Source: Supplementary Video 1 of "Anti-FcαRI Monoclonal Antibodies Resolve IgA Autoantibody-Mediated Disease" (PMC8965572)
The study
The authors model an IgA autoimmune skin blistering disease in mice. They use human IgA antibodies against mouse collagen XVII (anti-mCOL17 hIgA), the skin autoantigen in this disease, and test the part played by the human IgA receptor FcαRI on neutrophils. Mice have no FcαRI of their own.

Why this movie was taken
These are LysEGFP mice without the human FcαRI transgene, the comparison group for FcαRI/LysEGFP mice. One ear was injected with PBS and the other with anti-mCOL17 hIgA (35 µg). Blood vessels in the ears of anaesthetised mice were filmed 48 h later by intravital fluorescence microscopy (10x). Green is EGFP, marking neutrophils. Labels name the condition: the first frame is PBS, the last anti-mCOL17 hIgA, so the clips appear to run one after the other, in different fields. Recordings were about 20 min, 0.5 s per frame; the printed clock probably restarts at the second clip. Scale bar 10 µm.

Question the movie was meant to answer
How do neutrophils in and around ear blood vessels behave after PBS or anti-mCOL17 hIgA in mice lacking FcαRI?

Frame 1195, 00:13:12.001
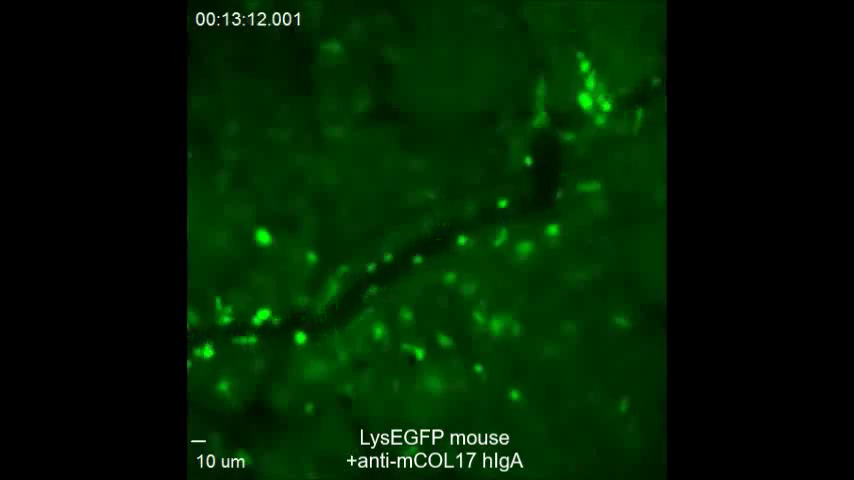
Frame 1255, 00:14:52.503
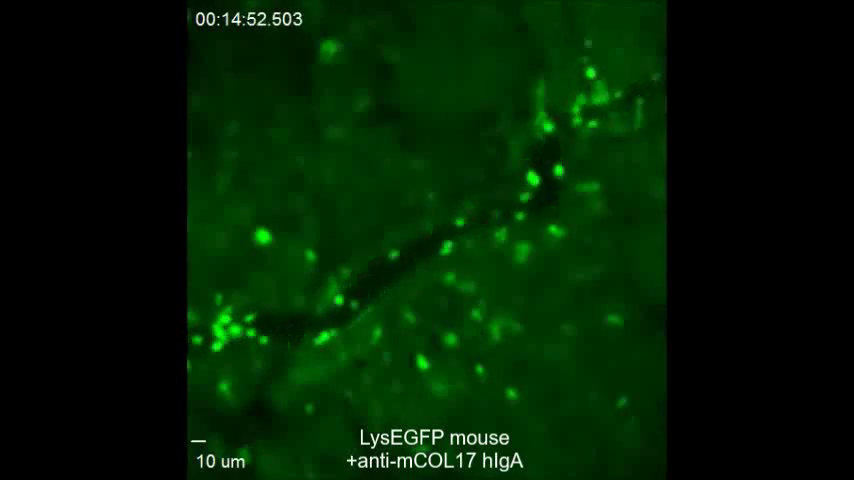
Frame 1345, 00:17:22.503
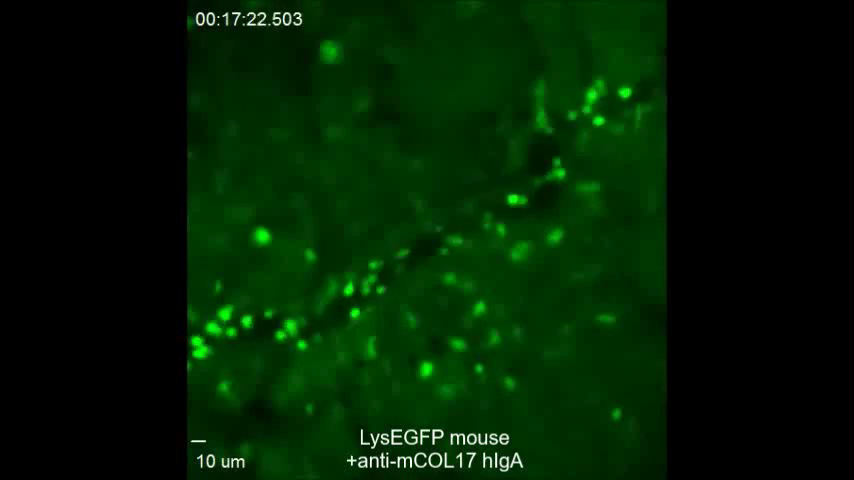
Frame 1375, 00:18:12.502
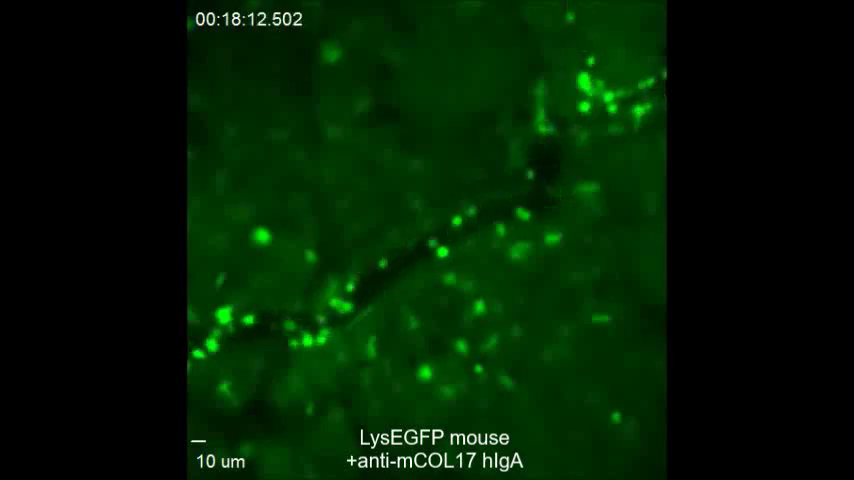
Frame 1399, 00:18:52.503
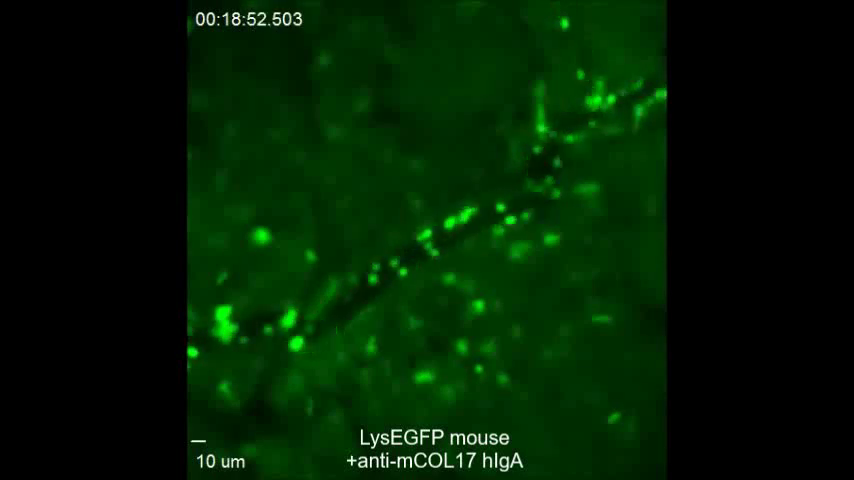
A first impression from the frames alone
An elongated neutrophil probably crawls out of the wall hot spot and up the feeder, against the direction earlier cells travelled. Seen: at about 13:07 a thin EGFP-bright cell lies just outside the cluster at the feeder mouth. In the following sheets (14:12, 14:52, 15:22, 16:32, 17:22, 18:12, 19:12, 19:57) a similar small, elongated cell lies progressively farther from the venule. The total shift is very roughly 20 µm in six to seven minutes, about 3 µm/min. It lies on the line that cells followed toward the venule between 2:51 and 5:06. The bright cell above the venule does not shift with it, so drift of the whole field is unlikely. My notes recorded no wall crossing and missed this displacement. Established: neutrophils can crawl inside vessels, including upstream, using β2 integrins, and they can crawl along the outside of a vessel after leaving it. Inference: this is either crawling inside the feeder against its earlier flow, or a cell that left the blood at the hot spot and follows the feeder's outer surface. It is the movie's best candidate for a cell leaving the rolling stream.

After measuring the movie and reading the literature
One neutrophil crawls slowly up a side vessel
In a mouse lacking the human IgA receptor, a single stretched white blood cell separates from a cluster on a skin vessel wall and creeps for about seven minutes along a small side branch, on nearly the same line that two earlier cells had followed quickly in the opposite direction; whether it was inside or outside the branch cannot be seen.

What decides the interpretation cannot be tested here: there is no vessel label, depth information or flow measurement, and there is one cell.

The reader nevertheless saw something real. In the IgA-injected ear of a mouse without FcαRI, neutrophils pile up on the venule wall where a thin side vessel opens. Early on, two round cells come down this feeder (frames 788-920), the second at about 0.6 µm/s. The feeder above the cluster is then empty in 73 of 73 frames, 922-1138. From about frame 1150 a cell in the cluster extends a thin process upward, separates and moves up the same line until the recording ends.

Tracked in 85 of 85 frames, 1186-1438, it covers 21 µm in 7 min, about 3 µm/min, speeding up from 1.6 to 4.4 µm/min. It stands out from local background in every frame. Its long axis turns with the bend. Later field drift is about 1 px against 29 px of movement. A simple object count missed it in 17 of 80 frames, all when it sat at the border of the counting box. The conditions that would have refuted it are not met.

So 1 of 1 tracked cell actively moves along the feeder line. Which side of the wall is open, about even. An apparent shift toward the outer surface disappeared, and slightly reversed, once an earlier field shift was corrected. Its speed is slow for published luminal crawling (10.4 µm/min), but faster than all but 1 of 63 other slow tracks in this clip; speed does not decide. It dims as it goes. No wall crossing is seen. "Against flow" is unproven: only two cells showed the downward direction, and none did so later.

The paper calls this group minimally activated and arrows extravasation only in FcαRI mice, while noting some influx in control sections. It does not describe this cell; Figure 1 holds no imaging of it. Video 2's FcαRI + IgA clip shows one slow wall departure but no feeder crawl. Videos 3 and 4 are duplicates, so there is no independent repeat.

Neutrophil crawling with and against flow in skin capillaries is in print, as are luminal crawling against flow and crawling within the wall at exit hotspots. What remains new is the setting alone, and one cell in one ear cannot be tied to IgA.

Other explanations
1) Different cells occupying the positions in turn: about 2%. Against: 85 of 85 frames with clear contrast and small steps. For: the automatic count alone had 17 empty and 3 double frames of 80, explained mainly by the box border.
2) Whole-field drift or focus change: about 1%. Against: later drift is about 1 px. The earlier 2-4 px shift is real but precedes the crawl.
3) Passive reflux after flow reversal: about 3%. Against: slow, steady, elongated. Feeder flow not measured.
4) A tissue cell in another plane passing over or under the feeder, not touching it: about 5% (part of the 93% would remain active crawling, but not on the wall). For: the clip holds many slow tissue cells and projection cannot separate planes. Against: it emerges from the wall cluster and follows the bend.
5) Compression artefact: under 1%. Background is blocky, but the object is clear in all 85 frames; the duplicate file shows it too, which is not independent.

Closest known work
Nearest: PMC4192594 (passages opened): neutrophils in mouse skin capillaries adhere and crawl with and against flow near S. aureus beads (Video S3). Same: skin, small vessel, upstream movement. Differs: infection, many cells, labelled vessels.
PMC4007766 (passages opened): luminal crawling in IL-1β cremaster venules at 10.4 µm/min, few cells against flow.
PMC10503216 (passages opened): in vitro, about half of long-crawling neutrophils go against flow to exit hotspots, needing endothelial ICAM2; here a cell leaves a cluster instead.
PMC6456621, PMC9672103 and PMC6303217, passages opened: exit hotspots and crawling within the vessel wall, with labelled walls and other stimuli; they match the perivascular reading.
PMC7066238 (passages opened): LysM-eGFP cells in skin after anti-COL7 IgG; extravasation, no upstream crawling in the passages read.
PMC7220926: search result only, not opened.
Left as new: only the setting, one cell in an FcαRI-negative, IgA-injected ear. The behaviour is known.

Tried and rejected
A backward tracker with a large window jumped to other cells before about frame 1250; a smaller window replaced it, and positions before 1183 rest on close-ups and the kymograph. Brightest-spot detection of the first descender locked onto a static cell at (243,305); those points were excluded, and only the second descender's speed was measured. The 2.4 px late sideways offset was first read as the outer wall; drift correction reverses its sign, so it was dropped. The first draft said the crawler's speed matched tissue cells; the 64 tracks include the crawler and only 1 of the other 63 was faster, so speed no longer supports the outside reading. The first draft also used the 60 of 80 corridor count as identity evidence; its empty frames are a box-border effect, replaced by the 85-frame contrast test. Dark-band fading is confounded by blur and compression. Individual rolling speeds in the venule were not resolved by three-frame sampling.

